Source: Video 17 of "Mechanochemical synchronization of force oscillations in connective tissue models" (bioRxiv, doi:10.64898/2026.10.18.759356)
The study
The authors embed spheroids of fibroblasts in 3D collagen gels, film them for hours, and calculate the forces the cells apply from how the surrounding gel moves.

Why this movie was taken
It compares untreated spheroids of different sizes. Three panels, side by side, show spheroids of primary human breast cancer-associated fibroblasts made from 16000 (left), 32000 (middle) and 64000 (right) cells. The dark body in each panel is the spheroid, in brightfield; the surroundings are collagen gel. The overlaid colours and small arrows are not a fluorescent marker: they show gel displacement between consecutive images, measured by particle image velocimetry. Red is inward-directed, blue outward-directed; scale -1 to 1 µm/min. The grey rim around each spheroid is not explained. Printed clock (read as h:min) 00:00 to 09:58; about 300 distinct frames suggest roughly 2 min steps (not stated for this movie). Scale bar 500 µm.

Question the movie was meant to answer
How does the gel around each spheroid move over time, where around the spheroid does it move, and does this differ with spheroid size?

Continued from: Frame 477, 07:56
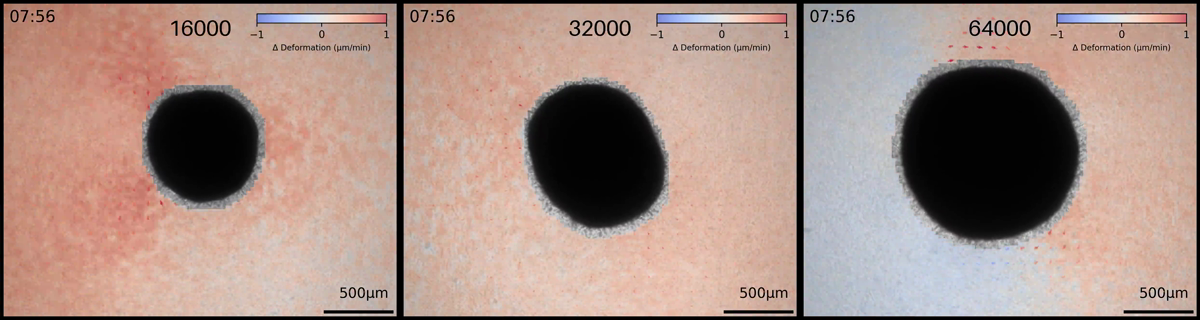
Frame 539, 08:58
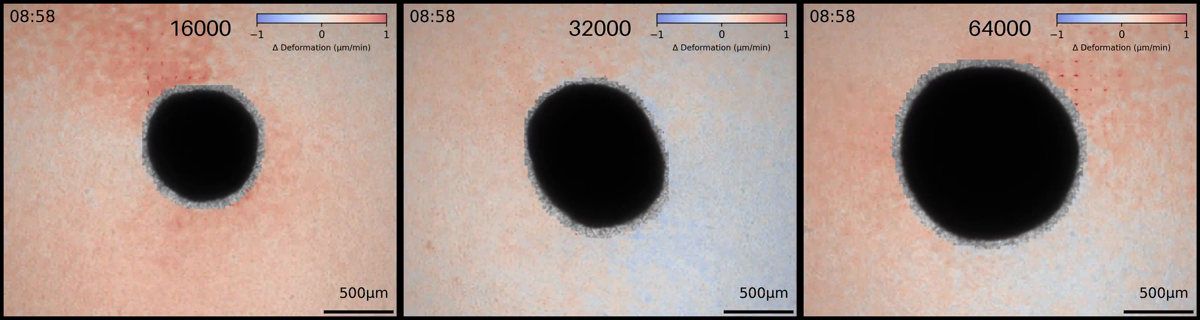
The fibroblasts hold their size-dependent rhythms through this hour. The 16000 spheroid releases at about 08:00, 08:20 and 08:39, every 19-22 minutes; the 32000 at 08:04, 08:16, 08:29, 08:42 and 08:56, every 12-14 minutes; and waves cross the 64000 about every 11 minutes. At 08:48 all three are between pulses and gel flows inward on all sides.

The opening of a pulse is visible around both smaller spheroids. At 08:17 two opposite sectors of the 16000's gel surge inward while one between them stalls, and outward motion covers the field from 08:19. At 08:27 the 32000's gel saturates inward in one sector with outward sectors on either side, and two minutes later it moves outward on all sides. A fast local surge that comes just before each release is probably the contraction itself, spreading along the rim.

In the 64000 the waves leave one flank weakly outward while another is drawn in, so its average rarely reverses. At 08:58 the 32000 is recovering from its latest release. The outlines remain smooth, without resolved invasion.

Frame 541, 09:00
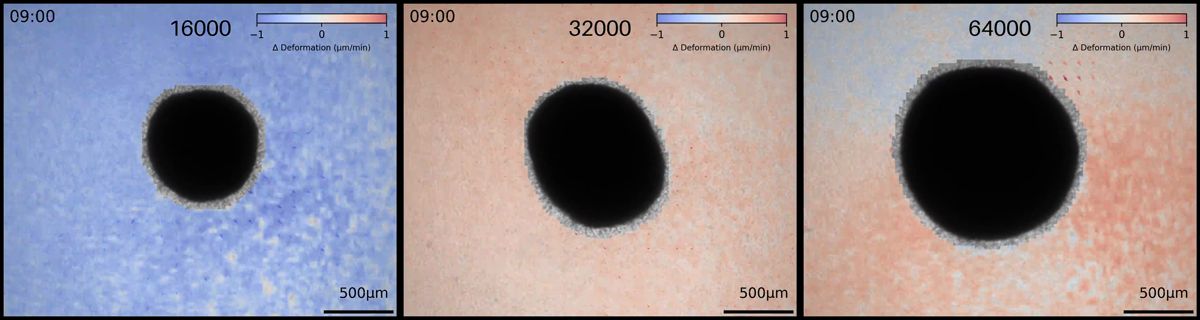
The fibroblasts around the 16000 spheroid begin a new pulse: gel goes from inward flow on all sides at 08:58 to outward motion across the field by 09:00. The change is ordered. At 08:58 inward flow quickens, at 08:59 one sector is still drawn in quickly while gel elsewhere already drifts outward, and by 09:00 all sides move outward at about 0.5 µm/min. A brief contraction that ends in a release spreading round the rim within a minute or two explains both the last fast sector and the reversal. Myosin-driven tension can slacken on this time scale, and taut collagen would recoil at once.

The 32000 spheroid is at another stage: its outward flank, left over from its own pulse, disappears and gel flows inward on all sides. Around the 64000, gel slows or turns weakly outward on one side while the faster inward flow moves to the opposite flank, as a wave crosses. Each spheroid thus keeps its own timing, which a disturbance common to the samples would not give.

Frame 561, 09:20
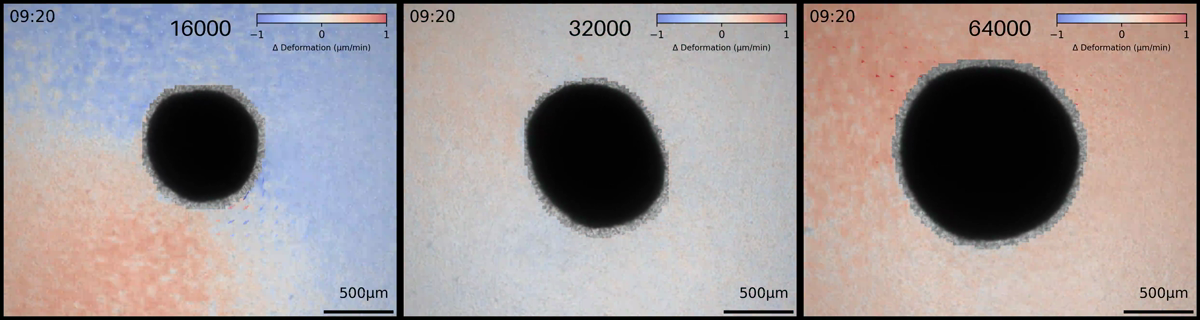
The fibroblasts pulse on schedule around all three spheroids. The 16000's release ends by 09:05; gel is inward on all sides from 09:07 to 09:17, and outward again by 09:20 except in one sector, the start of the next release about 21 minutes after the last.

The 32000 releases at 09:07 and again, weakly, at about 09:18. At 09:07 gel moves outward everywhere, again fastest roughly off the two ends of the long axis, as at 05:44, so shape may have some influence on where the release is strongest. The 09:18 event is shallow because the sides are out of step: at 09:17 two opposite sectors move inward while the flanks between hardly move or go outward. The rim may be losing the coordination it showed earlier, with several local contractions overlapping.

Waves pass the 64000 at about 09:05 and 09:15. Its slack side flips between 09:13 and 09:17, because the wave has moved on; by 09:20 its gel flows inward all round. The cells need not swap roles, only take turns. Net inward flow is 0.09-0.13 µm/min around all three.

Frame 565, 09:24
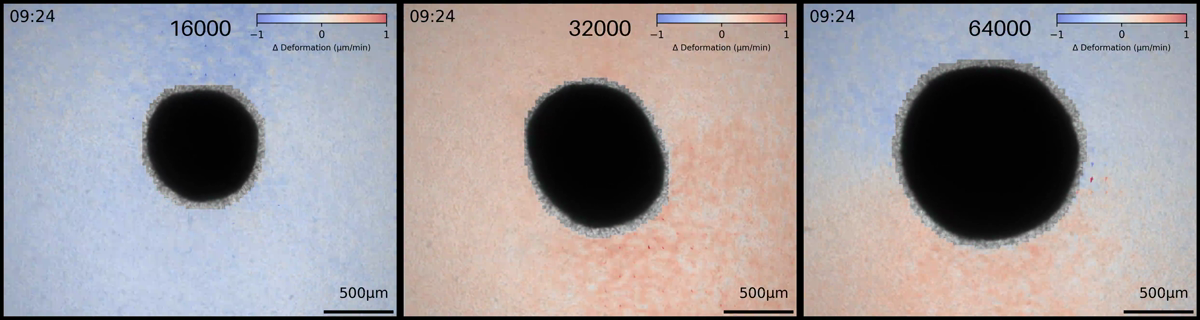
The fibroblasts around the 16000 spheroid go through the release phase of a pulse. The sector still drawn in at 09:20 reverses by 09:21, outward motion peaks at nearly 0.6 µm/min at 09:21-09:22, and by 09:24 it is weak on all sides, having returned about 2 µm of gel. A sudden drop followed by a gradual fade is what taut collagen should do if the cells slacken and then rebuild tension. The recoil hardly weakens with distance from the rim, but neither does inward flow by much, so this fits long-range transmission through stretched fibres.

The 32000 spheroid is recovering from its shallow pulse: its nearly still gel flows inward on all sides by 09:22 and is fastest on one side by 09:24.

The next wave is crossing the 64000. Its gel quickens on two opposite flanks at 09:22 while the sector between them stalls; by 09:23-09:24 that sector moves outward and the opposite side is still drawn in, with displacement running along the rim between them. Two fronts moving apart from the stalled sector would look like this.

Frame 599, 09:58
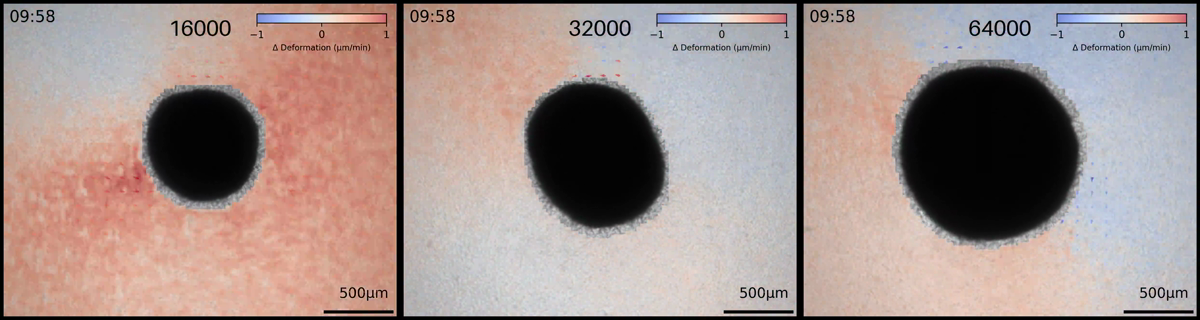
The fibroblasts are still pulsing when the recording ends. The 16000 spheroid releases once more at 09:41-09:45, about 21 minutes after the last, and by 09:58 its gel surges inward unevenly, much as it did before earlier releases.

The 32000's gel moves outward at 09:30, again fastest roughly off the ends of its long axis. After that its pulses change form. Between about 09:40 and 09:58 a fast inward patch, with an outward sector behind it, travels round the rim in one direction. The sides are no longer in step, so the average hardly reverses. A contraction wave that keeps circling would explain this.

The 64000 is crossed by waves at about 09:27, 09:37 and 09:48; at 09:35 and 09:47 most of its gel is outward or still while the side reached last is still drawn in.

After ten hours the edges look softer and the 32000's radius has grown by about 3%, perhaps early outgrowth, though no invading strands are resolved here. The 16000's lead at 09:58 is one moment in its cycle. Over the half hour all three draw gel in at only 0.10-0.14 µm/min.

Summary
Each spheroid is a ball of contractile cancer-associated fibroblasts that probably grip collagen through integrins and pull with actomyosin. From the first measured step, gel moved inward at about 0.3 µm/min, out to about a millimetre, and weakened only slightly with distance. In other work, collagen that stiffens under load carries tension far in this way (PMC7192581).

The pull is not steady. Each spheroid develops repeated pulses: a brief local surge of inward flow, an abrupt outward release lasting minutes, then a slower return. Around the 16000 spheroid each release gives back about 2 µm near the rim. Waves show first at 00:22 around the two larger spheroids, and at 00:43 the 16000 releases. The pulses then become more frequent over about six hours and continue to the end. In the 64000 the surge and the slack behind it travel round the rim, at roughly 0.25 mm/min at 01:40-01:52; in the 16000 nearly all sides release within two or three minutes. The cells probably contract and slacken in coordination with their neighbours. Focus or position errors are a poor explanation: the pulses have a repeated lopsided form, travel round the rim, and keep a separate rhythm in each spheroid.

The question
Over time, gel moves inward on average but with recurring reversals. Mean inward speed falls from 0.25-0.36 µm/min in the first two hours to 0.10-0.13 in the last two, as releases become frequent. Pulse intervals shorten, in the 16000 from 50-60 minutes to about 21.

In space, motion surrounds each spheroid and is fastest near the rim. The faster side changes because it marks where the wave is.

Size matters in three ways here. Larger spheroids pulse more often: by 07:00 about every 21 minutes (16000), 12-13 (32000) and 11 (64000). They draw gel in faster on average, 0.14, 0.19 and 0.22 µm/min over the whole movie, with most of the difference early. Their sides are less in step, so field-wide reversals are deepest around the 16000 and almost absent around the 64000. One spheroid per size limits this, and gel speed is not force.

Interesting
1. Contraction travels as a wave around the rim (64000 at 00:22 and 01:40; 32000 circling after 09:40). Neighbours might pass on stretch or calcium: stretch-activated contraction can give travelling pulses in theory (PMC12395394), and calcium oscillations in cultured myofibroblasts accompany contractions, but with periods of only a minute or two (PMC3653915). I am confident of the wave, unsure of the carrier. Test: image calcium and myosin reporters, and block gap junctions, stretch-activated channels or myosin.

2. Larger spheroids pulse faster although a wave has further to go. They may have more starting sites or recover sooner. Confidence in the ranking is good for these three spheroids, low in general. Test: many spheroids per size, mapping where each pulse starts.

3. Summed flow near the rims is roughly 100 µm or more inward, yet no spheroid shrank; the 32000's radius grew by about 3%. Collagen is probably compacting against the rim, and softer edges may be early outgrowth. Test: image fibre density by confocal reflection and label the rim cells.

